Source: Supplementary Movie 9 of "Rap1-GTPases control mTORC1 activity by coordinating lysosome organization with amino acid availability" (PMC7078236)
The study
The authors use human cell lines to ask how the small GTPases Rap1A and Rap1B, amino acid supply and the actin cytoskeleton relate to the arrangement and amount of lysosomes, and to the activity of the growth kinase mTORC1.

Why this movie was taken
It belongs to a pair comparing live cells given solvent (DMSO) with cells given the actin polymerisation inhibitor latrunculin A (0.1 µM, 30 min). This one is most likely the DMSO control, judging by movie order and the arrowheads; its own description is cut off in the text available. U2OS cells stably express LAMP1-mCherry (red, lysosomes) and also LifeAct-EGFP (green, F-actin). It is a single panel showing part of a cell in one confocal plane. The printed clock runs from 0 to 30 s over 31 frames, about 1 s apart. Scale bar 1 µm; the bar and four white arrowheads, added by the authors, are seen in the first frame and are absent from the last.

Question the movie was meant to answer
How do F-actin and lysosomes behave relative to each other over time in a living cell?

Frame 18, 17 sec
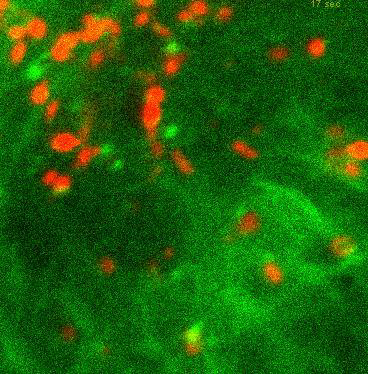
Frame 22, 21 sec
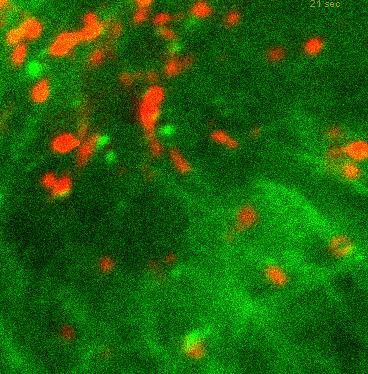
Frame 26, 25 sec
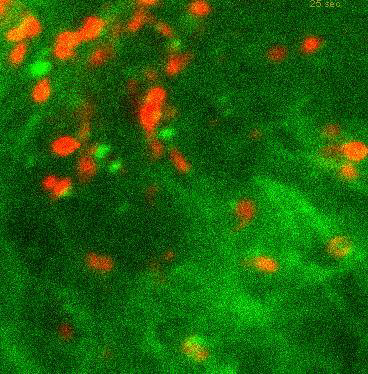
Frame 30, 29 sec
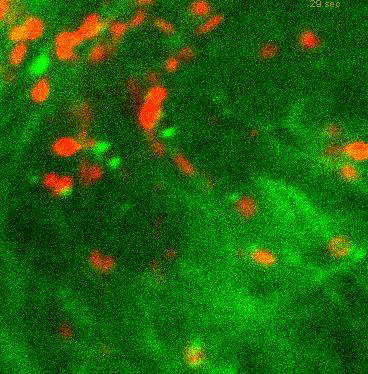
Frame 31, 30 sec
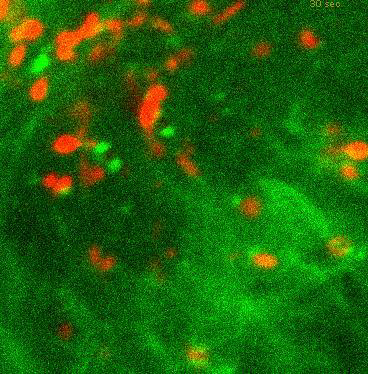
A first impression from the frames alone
LAMP1 membrane may be handed from one lysosome to another at an actin patch. Seen: a lysosome draws a point to a LifeAct patch (about frames 17-25). Its body then rounds up and moves off, leaving a small dim LAMP1 piece at the patch. By frames 29-31 a thin LAMP1 link joins that place to the tip of a different, tapered lysosome, and the patch stays bright throughout. Known: actin has been linked to lysosome fission in U2OS cells. Inference: one actin patch may be a junction where a fragment leaves one lysosome and is tethered to, or taken up by, a neighbour. This goes beyond simple fission. Two overlapping tubules in one plane could look the same.

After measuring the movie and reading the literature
Small lysosome bead parts beside actin patch
In one event in one cell, a dim bead that was already visible beside a lysosome in most early frames parted from it next to an actin patch and ended near a second lysosome; the movie cannot show whether membrane was cut off there or passed on.

Lysosomes often touch, fuse and divide, and actin can mark where they divide. The first reader saw a lysosome point at an actin patch, leave a piece there, and that piece become linked to a second lysosome.

What cannot be settled comes first. The claimed link did not pass a firm test. A model with no link fits or fails to fit frames 30 and 31 depending on how wide the bead is taken to be; only frame 29 has extra signal at every width. Movement of membrane cannot be tested in one plane with one LAMP1 colour.

What is seen is one event in one cell. In frames 17-25 the elongated lysosome points at the upper LifeAct patch. From frame 26 its body rounds up and leaves, and a dim spot stays by the patch; the two are resolved in 6 of 6 remaining frames. The field does not drift.

The earlier frames matter. A similar spot is beside the same lysosome in 31 of 31 frames, and in 11 of the first 14 a dip separates it from the body. The likely reading is that the 'remnant' is this older bead. That is inference: in frames 15-25 bead and body are merged, and a thin neck could have been cut later.

Some results go against my reading. The patch brightens about fourfold above threshold as the bead arrives, and lies beside the gap as it opens. The bead is dimmer after parting. These favour actin-linked fission, which I put at about 22%. On the other side, the lower patch brightens as well, and the shared motion is not specific to the upper patch.

In the latrunculin movie one pair of bright lysosomes parted twice with no green spot at the site. This shows that a similar look does not need a visible patch; it gives no rate, and the bodies differ from the dim bead.

The paper states that actin dynamically associates with lysosomes. Its Supplementary Fig. 11c appears to picture this site near frame 21, unmarked. The nearest paper opened shows actin at lysosome fission in U2OS cells. The only new part would be a hand-over to a neighbour, at about 5% and untested.

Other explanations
(1) Actin-associated fission of a bulb, no hand-over: about 22%. For: merged in frames 15-25, clean parting in 26-31, brightening patch beside the gap, and actin marks U2OS lysosome fission in print. Against: dip between bead and body in 11 of 14 early frames; before parting the patch is beyond the bead rather than at the neck; the lower patch brightens too, so focus or a local rise is possible. (2) Fission, then tethering to or uptake by the tapered lysosome: about 5%. For: positive corridor excess in frame 29 at all widths and in 30-31 at narrow widths. Against: it vanishes in frames 30-31 at sigma 4.2, no uptake is seen, movie ends. (3) A tubule already joining all three, moving in and out of focus: about 5%. For: streak crosses the gap and the bodies overlap in early frames. Against: no ridge could be followed. (4) Other, including a different small vesicle swapping in: about 3%. Stage drift is excluded.

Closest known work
Nearest: PMC11245118 (opened by search words): U2OS, LAMP1-mCherry, ER-anchored actin probe enriched at 96-100% of 70 scored fission events across mitochondria, endosomes and lysosomes. Same cells and marker; differs in probe, and no hand-over in passages read. What is left as new is only a possible hand-over to a neighbour, untested here. PMC6697732 (opened): LifeAct with LAMP1, actin puncta on autolysosomes, needed for tubulation in starved NRK cells. PMC11498936 (opened): actin drives fast homotypic late-endosome fusion; slow bridge fusion to lysosomes; mouse visceral endoderm. PMC5927470 (opened): actin patches on the Coxiella vacuole are preferred fusion sites. PMC8186482 (opened): tethers, pores and kiss-and-run between late endosomes and lysosomes. Abstract only: PMC8610251, lysosomes cycle through fusion and fission; PMC9274145, branched actin at endosome bud necks.

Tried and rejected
Link model of a check: profile placed wrongly (crop offset), its link numbers discarded. Link model of a check: bead width varied by frame; replaced by the fixed-width series of a check, which is inconclusive. My earlier claim that the patch lies on the bead's far side holds before frame 26 only. Bead-patch co-motion: vertical steps correlate 0.57 in frames 17-31 (permutation p = 0.016), but the lower patch gives 0.52 and the patches correlate 0.83 with each other; horizontal steps with the upper patch -0.06; so not specific. Patch counts 8.2 and 1.9 peaks per frame in movies 9 and 10 are qualitative, as green is half as bright in movie 10. A dim-satellite count (8.5 per frame in movie 9, 10% near a patch; 4.3 in movie 10, none near a patch) takes in noise and edges of saturated lysosomes and was not validated; no rate is claimed. Movies 7 and 11 lack a channel.

